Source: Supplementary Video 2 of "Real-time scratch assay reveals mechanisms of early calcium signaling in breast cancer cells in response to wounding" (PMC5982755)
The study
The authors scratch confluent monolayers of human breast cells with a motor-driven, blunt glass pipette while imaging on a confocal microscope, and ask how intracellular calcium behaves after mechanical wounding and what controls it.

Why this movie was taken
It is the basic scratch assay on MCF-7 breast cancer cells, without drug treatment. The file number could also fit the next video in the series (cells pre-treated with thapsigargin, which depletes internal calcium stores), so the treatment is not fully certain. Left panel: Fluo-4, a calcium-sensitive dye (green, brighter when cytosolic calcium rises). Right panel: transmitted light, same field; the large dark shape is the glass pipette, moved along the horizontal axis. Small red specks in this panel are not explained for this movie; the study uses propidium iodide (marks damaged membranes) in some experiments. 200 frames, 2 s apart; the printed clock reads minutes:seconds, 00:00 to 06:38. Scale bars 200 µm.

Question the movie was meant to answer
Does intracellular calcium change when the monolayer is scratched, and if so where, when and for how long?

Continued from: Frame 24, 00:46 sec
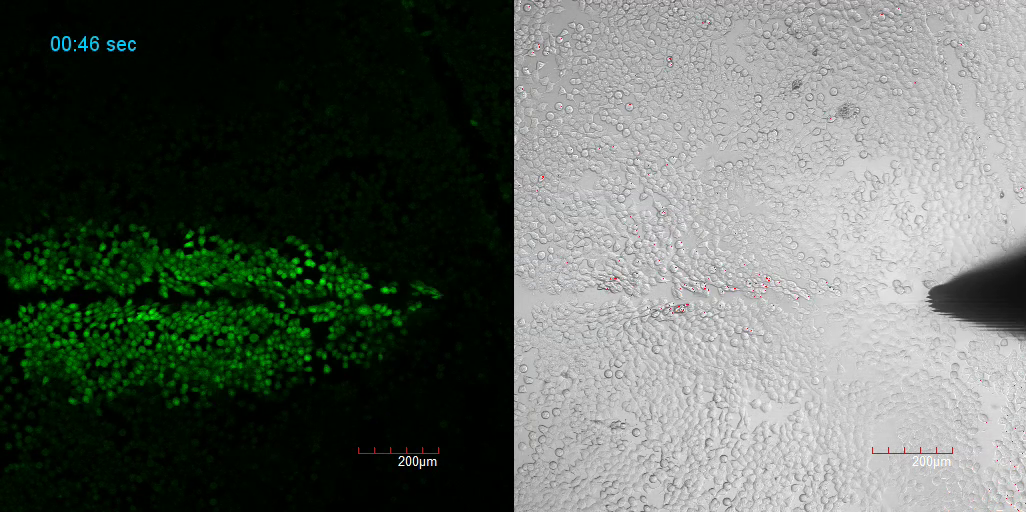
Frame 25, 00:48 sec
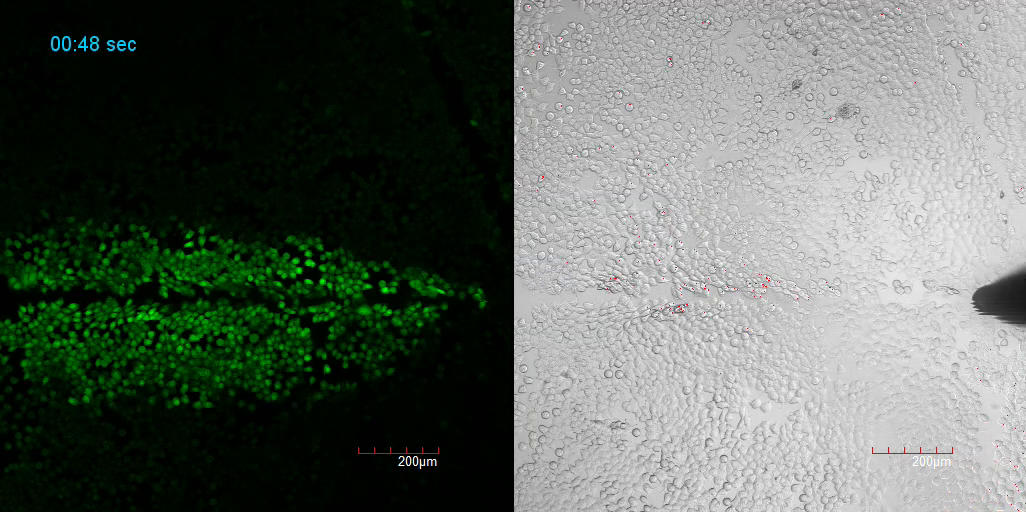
Cells around the cell-poor stretch are now answering the injury with a delay, joining the isolated active group to the main band. As the tip advances about 120 µm, Fluo-4 rises in cells bordering that stretch, especially on the flank where the break lay. The break at 00:46 therefore partly reflected cells that had not yet responded, not only missing cells. ATP diffusing over bare substrate or signalling through contacts around it could both explain this.

The drawn-out, high-calcium cells formerly at the glass now lie behind it as a spindle-shaped cell and a twisted strand, still attached and without visible specks. They were probably sheared hard enough to admit calcium, but obvious rupture is not shown. A fresh small group is bright at the new contact zone, and cells farther ahead stay dim.

On the other flank, more outer cells brighten, while the oldest edge hardly moves. The sheet beside the first-scratched stretch is now recovering: its relayed cells have lost about 30% of their peak signal while new cells are still being recruited elsewhere. Activation and clearance therefore overlap, each following the pipette along the wound.

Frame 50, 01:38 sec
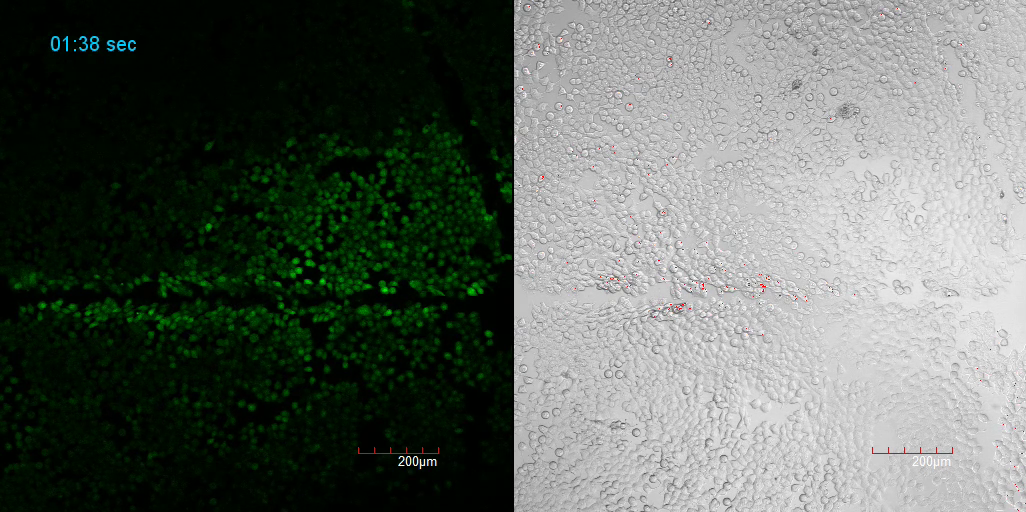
Cells are clearing their calcium in the order they were recruited, while the wave keeps moving outward beside the newer half of the wound. Beside the oldest stretch, relayed cells fall to half their peak by about 00:56 and are near baseline by about 01:30, whereas the first few rows at the wound stay bright. Pumps have probably caught up in the relayed responders, while edge cells may still admit calcium through damaged membrane or open channels.

After the pipette leaves the field, the front on the flank facing the cell-free strip advances at roughly 5-7 µm/s to about 430 µm from the track. Cells beyond the strip light up in step with those on the near side, so bare substrate does not stop the signal; a diffusible messenger such as ATP explains this easily, although the wound also continues out of view toward those cells. The other flank responds more dimly and patchily, but its front also passes 300 µm, and sooner.

Strong, transient responses in intact-looking cells this far away favour store release and make thapsigargin pretreatment unlikely: in the study's thapsigargin movie, calcium stays within about 80 µm of the track. The wound margins have not moved closer together.

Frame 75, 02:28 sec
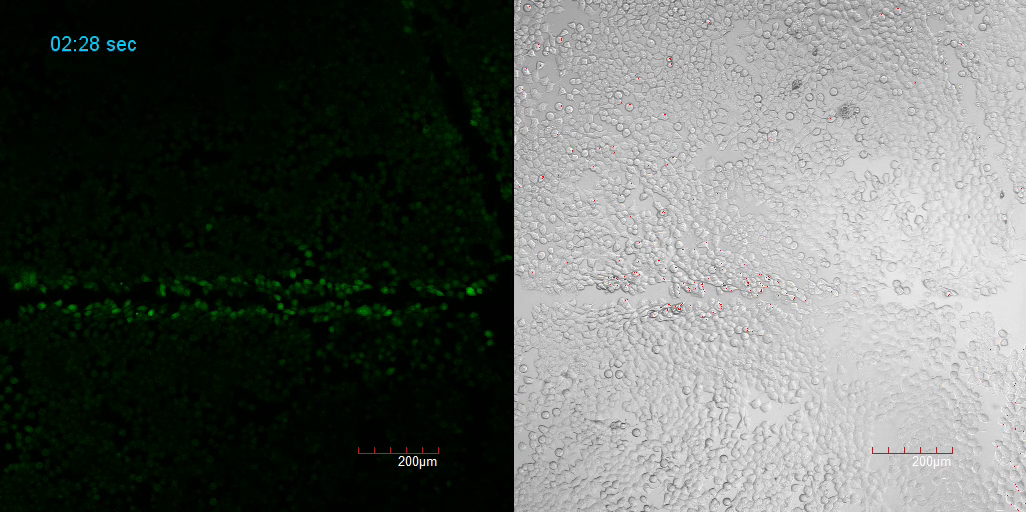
The sheet is separating into a transient response in distant cells and a sustained one at the wound. Outward spread essentially stops by about 01:46-01:58, some 460 µm from the track and in cells on both sides of the cell-free strip. The large active patch then fades steadily, with cells near that strip among the last to dim, roughly following their later recruitment. By 02:28 most are near baseline, probably because the triggering messenger has faded and pumps return calcium to stores or export it. Bleaching alone would not spare the edge.

Fluo-4 stays high, at roughly 60% of its peak rise on average, in a rim about one to three cells deep on both margins, about two minutes after injury along the oldest stretch. These cells still hold the small, diffusible dye, so large unsealed tears are unlikely in most of them. Small leaks, strain-opened channels or store-operated entry could sustain their calcium. Some cells a few rows back beside a cell-poor patch have not finished recovering, in keeping with their late recruitment. The track has not visibly narrowed.

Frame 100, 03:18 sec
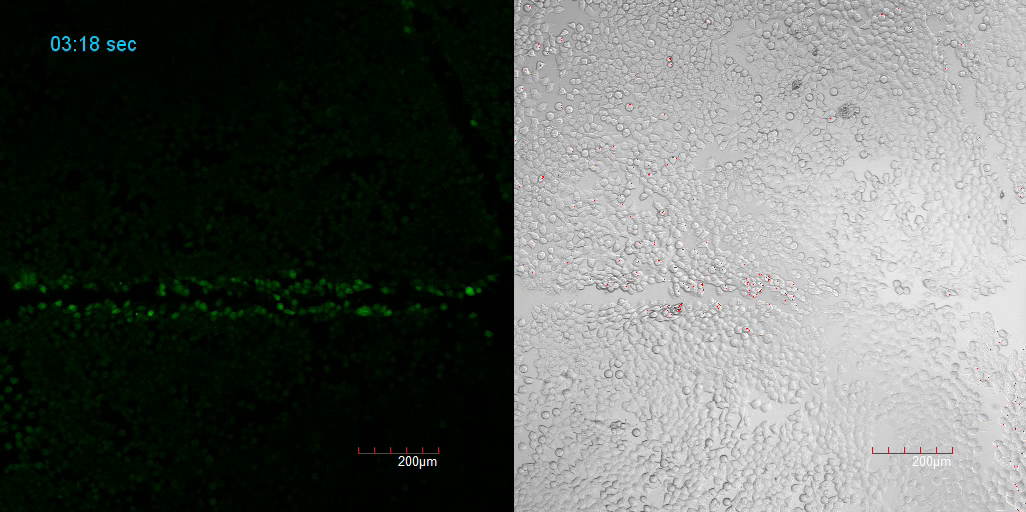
Two calcium states are now cleanly separated: intact cells away from the wound have finished recovering, while edge cells stay high. The last dim activity in the large patch and near the cell-free strip fades mostly by about 02:52, and no second wave or clear oscillation follows. Cells a few rows back beside the cell-poor patch also recover, mostly by 02:44-02:52, so they behave as late relayed responders.

The rim loses only about 10% of its signal over 50 s and keeps its depth of one to three cells, about three minutes after the oldest stretch was scratched. Such slow decline probably means continued entry, through small leaks or open channels, nearly balances pumping. Its sharp border argues against abundant lingering ATP as the sole cause, unless neighbours' receptors have desensitised. The sheared clump at one margin may contain torn cells, but the specks on it do not prove that, and most bright edge cells have none. The gap has not visibly closed.

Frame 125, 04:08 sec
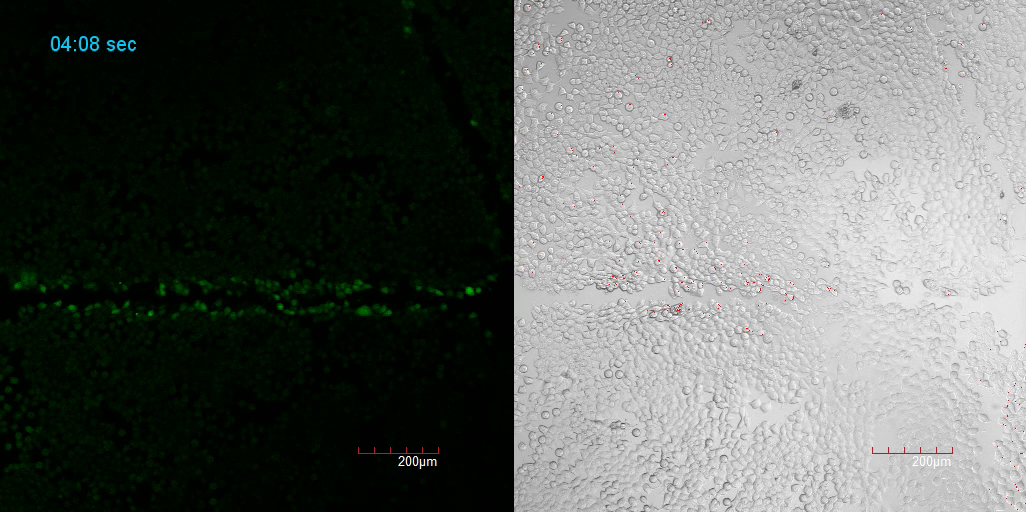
The wound-edge cells keep their calcium high, and the rest of the sheet stays near baseline, so the system has changed little in 50 s. The same individual cells in the one-to-three-cell rim remain bright nearly four minutes after the oldest stretch was scratched. The typical cell loses about 5% of its signal, but about a quarter lose close to a fifth or more, so edge cells are starting to differ. Unstimulated cells show no loss of Fluo-4 over the same time, which makes bleaching a weak explanation; slow calcium clearance or dye leakage is more likely.

The rim neither flickers nor recruits neighbours. This stable, cell-by-cell pattern suggests a lasting state inside injured cells, not repeated rounds of signalling. Continued calcium entry is the best-supported cause: in the study's movie without external calcium, edge cells return to baseline within minutes, so their pumps can work when entry is removed. Weaker pumping could still add to it here.

More specks appear along one margin of the older wound, but they come and go while the underlying cells keep their Fluo-4, so they do not show new rupture. The gap remains open, with no obvious cell advance.

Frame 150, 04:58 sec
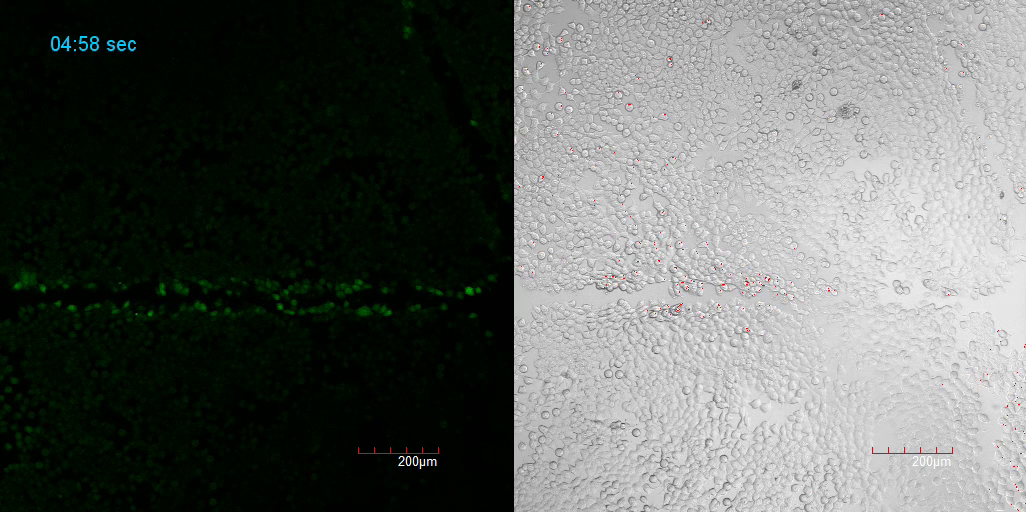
The wound-edge cells still hold high calcium about 4 min 40 s after the scratch began, with no new event in the sheet. The same cells in the rim stay bright, though the rim as a whole loses roughly another tenth of its signal over 50 s. Unstimulated cells do not fade, so this is probably slow calcium clearance or dye leakage and not bleaching. Neighbours remain near baseline, so high edge calcium is not restarting a wave. They could be refractory, or the edge cells may no longer release enough messenger.

The older cell-free strip offers a useful comparison: most cells bordering it are dim, with only a few brighter ones. Having a free edge is therefore not enough to keep calcium high, which points to recent mechanical injury, although cells at the older edge may have had time to adapt. Persistent entry remains the likeliest cause, with impaired pumping a possible addition.

Specks still come and go without matching Fluo-4 loss, and the gap shows no visible closure, as expected for migration over minutes.

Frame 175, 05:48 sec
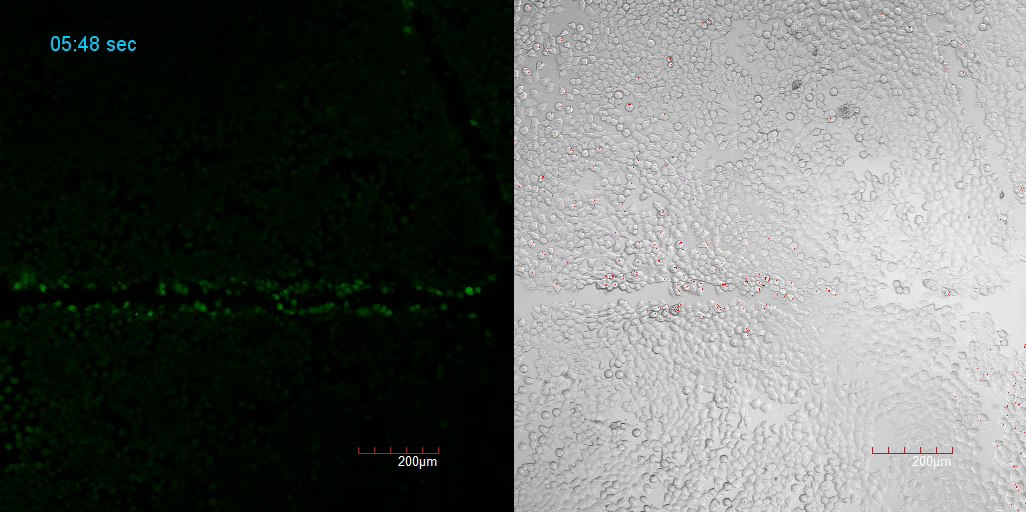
The injured margin keeps its calcium raised about five and a half minutes after the scratch began, while the rest of the sheet remains quiet. The same rim cells are still visible, with no flicker, newly recruited neighbours or sudden loss of dye from a bright cell. Most of them therefore neither restore resting calcium nor visibly burst.

The rim is, however, becoming uneven. It loses roughly another tenth of its signal over these 50 s. Compared with its level at 03:18, a typical edge cell keeps about three quarters, and a quarter of the cells keep only about half or less, while others have barely changed. Unstimulated cells do not fade, so bleaching is an unlikely cause. Injured cells probably differ in how fast they reseal, close their channels or pump calcium out; slow dye leakage from some of them could look the same.

Cells at the margins make no obvious advance into the gap, and the sheared clump stays where it was left, with no new calcium event around it.

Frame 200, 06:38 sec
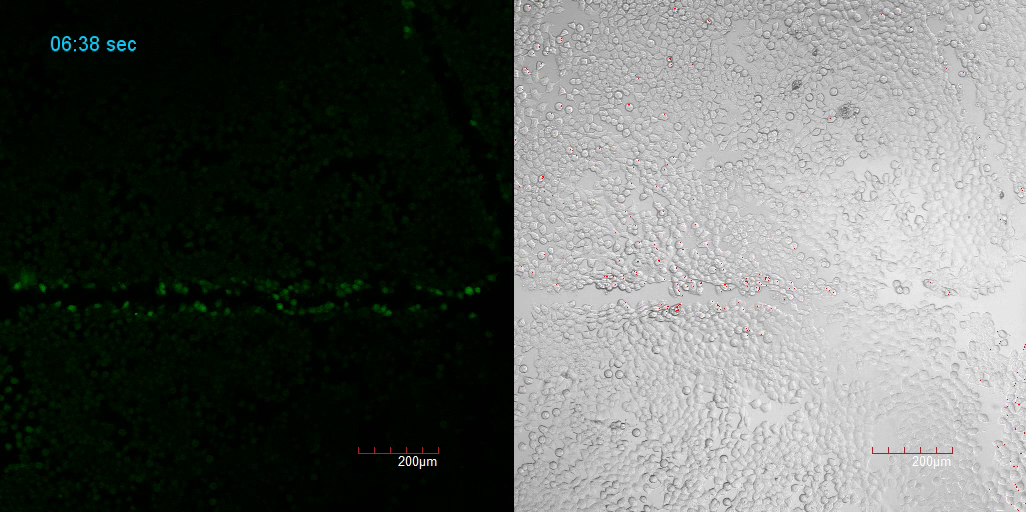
Many wound-edge cells keep calcium raised to the end of the movie, more than six minutes after the scratch began, while the rest of the sheet stays near baseline. The decline continues slowly: a typical edge cell is down to just under 30% of its own peak rise but still shows about four times its resting Fluo-4 signal, and about one in ten has nearly recovered. No new wave appears. Full recovery in most edge cells therefore takes longer than this recording. Slow leak or lasting channel entry probably sustains the rise, with weakened pumping a possible addition.

The margins have moved by no more than about 2 µm since the pipette left, so the calcium response runs its course well before any closure.

The movie thus shows calcium rising within seconds at the glass, spreading hundreds of micrometres through undisplaced cells for about a minute and a half, then clearing there but not at the edge. The far transient probably comes from store release triggered by ATP. This movie alone cannot show that, but in the study's other movies thapsigargin or ATP-degrading apyrase keeps the response close to the wound. The contrast also makes thapsigargin treatment here very unlikely.

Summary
Resting MCF-7 cells keep cytosolic calcium low by pumping it out and into stores, and Fluo-4 is dim until the pipette starts dragging at about 16 s. The first cells at the glass are high in calcium by 18-20 s, probably through strained or torn membrane. A second response then spreads sideways through undisplaced cells. It trails the tip as a wedge (00:32, 00:42), is fastest near fresh injury and slows farther out, as a diffusing messenger such as ATP would.

The spread is uneven. Beside the oldest stretch it slows at about 140-175 µm by 00:32 and ends near 160-200 µm on one flank and 270 µm on the other. Beside the newer half it passes 300 µm on both flanks and reaches about 460 µm on one, stopping by about 01:46-01:58. Recovery follows the order of recruitment: relayed cells beside the oldest stretch dim from about 00:40, reach half by 00:56 and approach baseline by 01:30; those beside the newer half recover by about 02:52. A rim one to three cells deep stays raised to 06:38, fading slowly and unevenly. The gap does not close.

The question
Yes: calcium rises when the sheet is scratched. The movie answers whether, where and when clearly for this one field. Cells are dim at 00:00, active at the glass by 00:20, and active in a widening band at 00:32 and 00:42. Duration is answered partly. Intact-looking cells away from the wound recover within about one to two minutes (01:38, 02:28, 03:18). Typical edge cells at 06:38 still show about four times their resting signal, though under a third of their peak rise, so their full duration is unknown.

Fluo-4 is not ratiometric, which limits comparisons of amount, but unstimulated cells do not fade, so bleaching explains little. This movie alone does not identify source or messenger. The study's other movies do help: thapsigargin or apyrase keeps the response near the wound, and a P2Y2 blocker is reported to stop propagation, pointing to ATP acting through P2Y2 receptors and store release. MCF-7 cells express P2Y2 (PMC12071985). Without external calcium the signal spreads but the edge recovers, so the lasting edge signal needs calcium entry. The wide spread here also makes thapsigargin treatment very unlikely.

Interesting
1. Fresh-edge cells hold calcium high while most cells along the older cell-free strip stay dim. Recent injury, not a free edge alone, probably sustains entry; I am confident of the contrast, less of the route. Edge cells also differ: some barely fade and about one in ten nearly recover. A membrane-repair dye beside channel blockers would show whether resealing sets the pace; a gap made by lifting a barrier would separate edge from injury.

2. The wave differs between flanks and along the wound: farther on one flank beside the oldest stretch, brighter and slower on the opposite flank beside the newer half, and wider where the glass moved faster. Flow-carried ATP, cell density, dye loading or uneven coupling could explain this; the asymmetry is clear, its cause a guess. Reversing the scratch, changing its speed or controlling perfusion would help.

3. Cells around a nearly bare stretch respond late (00:46-00:48), cells beyond the older cell-free strip respond in step with those before it (about 01:30-01:50), and some outer cells look as bright as edge cells (00:44). A diffusible signal triggering store release in each cell fits best; confidence is moderate, because the wound continues out of view beyond the strip. MCF-7 cells also have weak gap-junction coupling (PMC3858871). Scratching beside isolated cell islands, with purinergic or IP3-receptor block and a ratiometric sensor, would test it.

